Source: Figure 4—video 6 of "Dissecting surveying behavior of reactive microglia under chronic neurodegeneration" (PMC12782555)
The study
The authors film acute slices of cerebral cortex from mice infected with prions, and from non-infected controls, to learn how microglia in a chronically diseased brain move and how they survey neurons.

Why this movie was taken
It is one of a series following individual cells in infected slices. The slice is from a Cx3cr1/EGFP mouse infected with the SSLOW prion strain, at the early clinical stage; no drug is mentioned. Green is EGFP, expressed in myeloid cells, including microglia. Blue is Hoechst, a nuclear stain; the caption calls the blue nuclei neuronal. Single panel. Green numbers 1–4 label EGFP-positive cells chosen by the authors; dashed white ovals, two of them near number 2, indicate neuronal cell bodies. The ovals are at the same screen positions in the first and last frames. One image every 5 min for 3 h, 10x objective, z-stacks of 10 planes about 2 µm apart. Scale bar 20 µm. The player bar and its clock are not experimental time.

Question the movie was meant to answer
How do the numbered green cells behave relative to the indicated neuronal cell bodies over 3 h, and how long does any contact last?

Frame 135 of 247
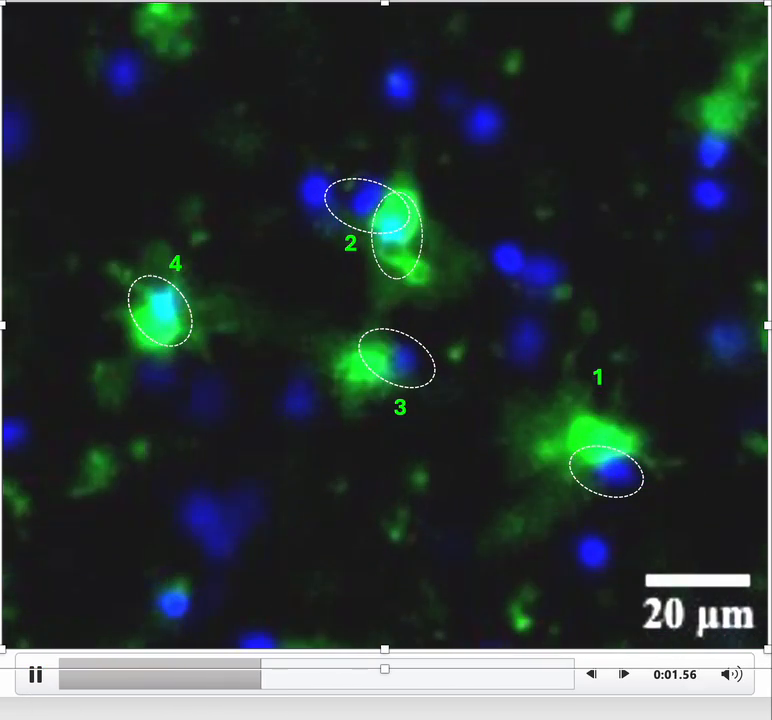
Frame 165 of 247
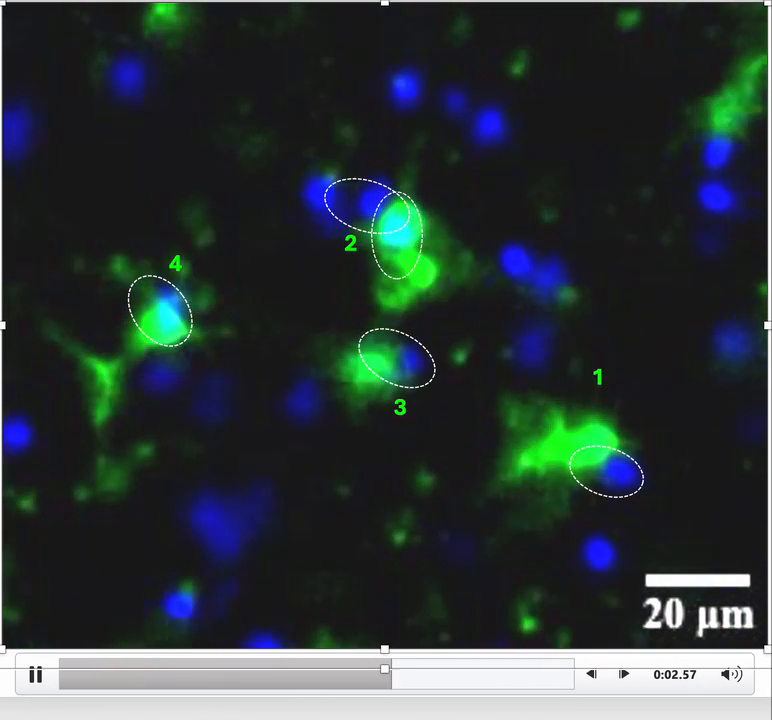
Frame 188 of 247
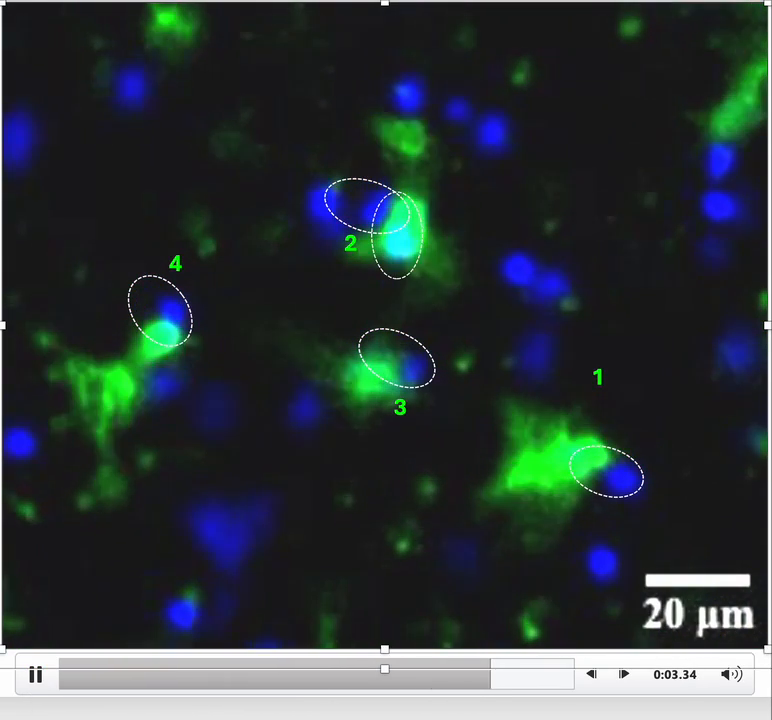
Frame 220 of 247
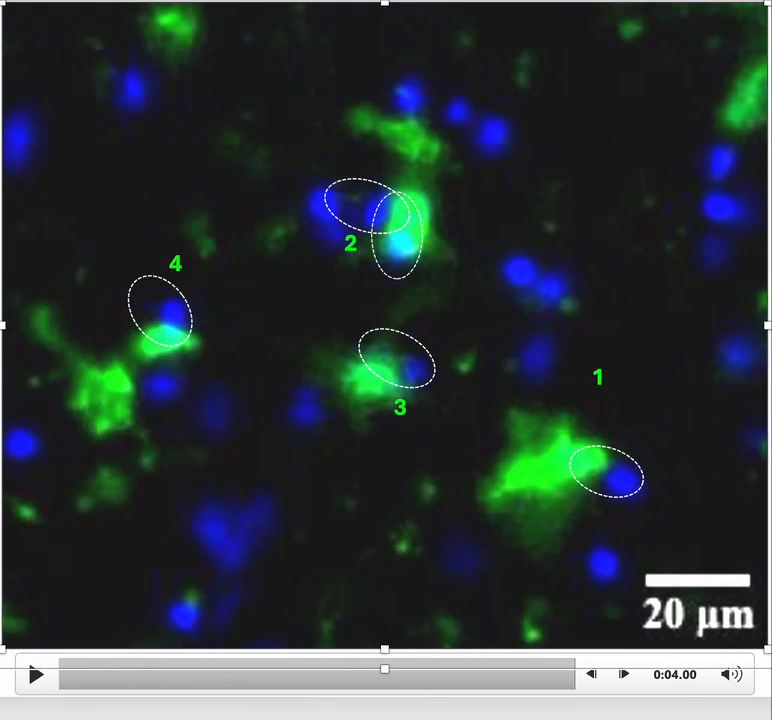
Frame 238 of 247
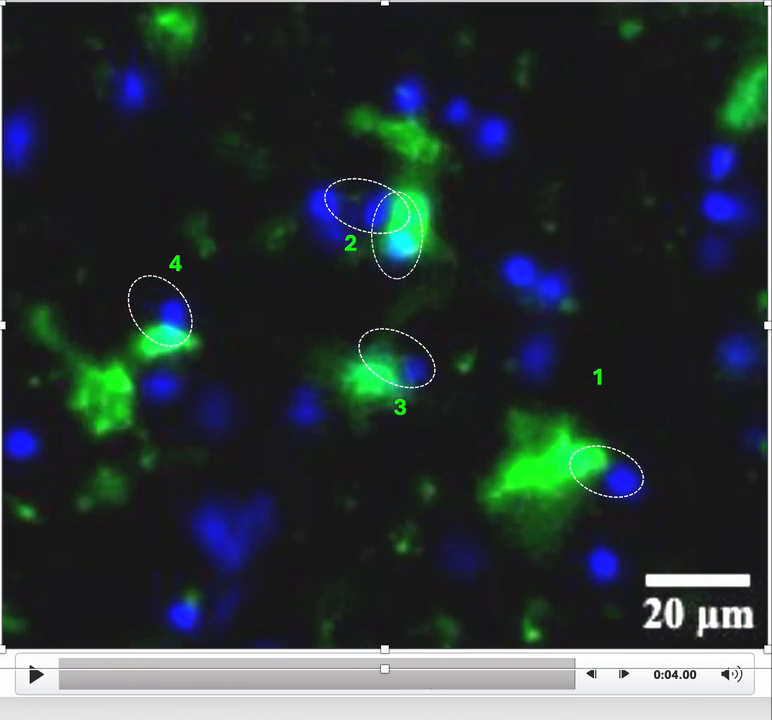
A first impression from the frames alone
Cell 2 flips its protrusion from one pole to the other. Seen: a compact lobe toward cell 3 is bright at frame 183 and essentially gone at frame 188. By frame 188 a bulb stands out on a strand at the opposite pole, and it grows into a side arm by frames 204-210 while the body stays put. Inference: the near-coincident loss and gain suggests that the poles compete for a limited pool of cytoplasm, membrane or actin regulators, a whole-cell polarity switch without body movement. One event cannot exclude coincidence.

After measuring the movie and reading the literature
A brain immune cell swaps its arm's side
In one cell of a prion-infected mouse brain slice, a microglia-like cell lost most of the thick arm on one side of its body within five minutes while a bulb on the opposite side, begun one image earlier, kept growing, and its nucleus stayed in place.

What is seen is one event in one cell (1 of 206 still-soma cell-steps in this movie, 0 of 485 in three other infected movies, 0 of 1,274 in the control). Whether its two poles are causally coupled was not tested, and the one available test went against a general rule.

Cell 2 is a blunt, reactive microglia-like cell lying against nuclei. In the first hour it shifts south, and from about 55 min it carries a thick lobe toward cell 3. Between 150 and 155 min, one acquisition step, the south signal falls from 312 to 54 while the north rises from 103 to 249, reaching 393 at 180 min with a side arm. The nucleus moves about as much as its neighbours drift. The observation holds.

The change is mainly local: it is the largest of 34 steps in the cell-2 box, with Hoechst brightness and spread steady. But drift and whole-field change are also above usual in that step, and a dim veil stays where the lobe was, so a part played by depth is not excluded.

Two details change the first reading. The bulb grows where a faint strand was seen before, although the strand's outer part is near background at 110-120 min, so continuity is inferred. And the bulb starts one image before the lobe is lost, so release of material from a collapsing lobe did not start it.

A limited pool is not established. Step changes are anticorrelated after 60 min (r = -0.52), but not significantly once this event is removed (-0.18), and not at all in the first hour (0.00). The north gains only about 57% of what the south loses, and total green is too variable and saturated to test conservation. Tension, contact with cell 3, an outside cue and coincidence stay open.

Smaller reversals occur in the non-infected control too (9 of 1,274 above 0.05), so no link to disease is claimed. The score threshold was set after seeing the event.

Figure 5a appears to print this cell before and after; the text discusses contact with two neurons and oscillation between somas, not a pole reversal. The nearest known result, opened, is paired extension and far-side retraction under applied ATP or amyloid, with a membrane-redistribution idea. What remains new is a single spontaneous case. I rate it real, a new case of a known kind, of modest interest.

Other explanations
1. Independent protrusion and retraction that coincide (about 0.40). For: only 1 event; no significant anticorrelation without it; bulb starts first; north gain is only about 57% of south loss. Against: opposite directions (cosine -0.99) and the largest local step.
2. The lobe or bulb changes depth (about 0.10 as main cause). For: a dim veil remains; drift and whole-field change are above usual in this step; z-stacks are not supplied, and the Methods passages read do not say whether the movie shows one plane or a projection. Against: median Hoechst brightness and spread unchanged; 10 planes of 2 um are said to span the slice.
3. A second EGFP-positive cell or fragment at the north pole (about 0.05). Against: the bulb sits on a strand that reaches cell 2.
Within a coupled change (about 0.45) these cannot be told apart: a shared pool, membrane or cortical tension, contact-triggered withdrawal from cell 3, or an outside cue.

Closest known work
Nearest, opened: PMC13296839, microglia in slices extend processes toward applied ATP or amyloid while retracting those on the far side on a similar timescale; the authors suggest fast redistribution of plasma membrane. Same: opposite-side extension and retraction and the shared-membrane idea. What is left as new: one spontaneous case (no stimulus applied by the experimenter), in a reactive cell in a prion-infected slice, with blunt lobes and a bulb that starts one image before the loss.
PMC9674339 (opened): zebrafish microglia engulf through one branch at a time, with the centrosome moving into it; differs in engulfing dying neurons and in tracking the centrosome.
PMC10150694 (opened): in neutrophil-like cells one of two competing fronts retracts, consistent with mechanical coupling; differs in cell type and channels.
PMC8595366 (search abstract only): induced polarity reversal in neutrophil-like cells.
PMC12157537: preprint of the source paper, not opened.

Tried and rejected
Global focus jump, drift and brightness change as main causes: not supported, but this step does have above-usual drift and whole-field change; local depth change is not excluded. Repeated frames were collapsed to distinct images.
General antagonism of the poles: level correlation -0.86 reflects slow trends; the step correlation depends on one event.
Material conservation: not shown.
Strand continuity: outer part near background at 110-120 min.
Repeat in other movies: 0 of 4. The Fig 5 video 3 candidate is soma translocation; the 0.43 in Fig 4 video 4 has about 4 um of tracked movement and was not inspected step by step.
The first-hour north-to-south change is partly soma movement and was not counted as a second flip. The first script failed on a missing module.

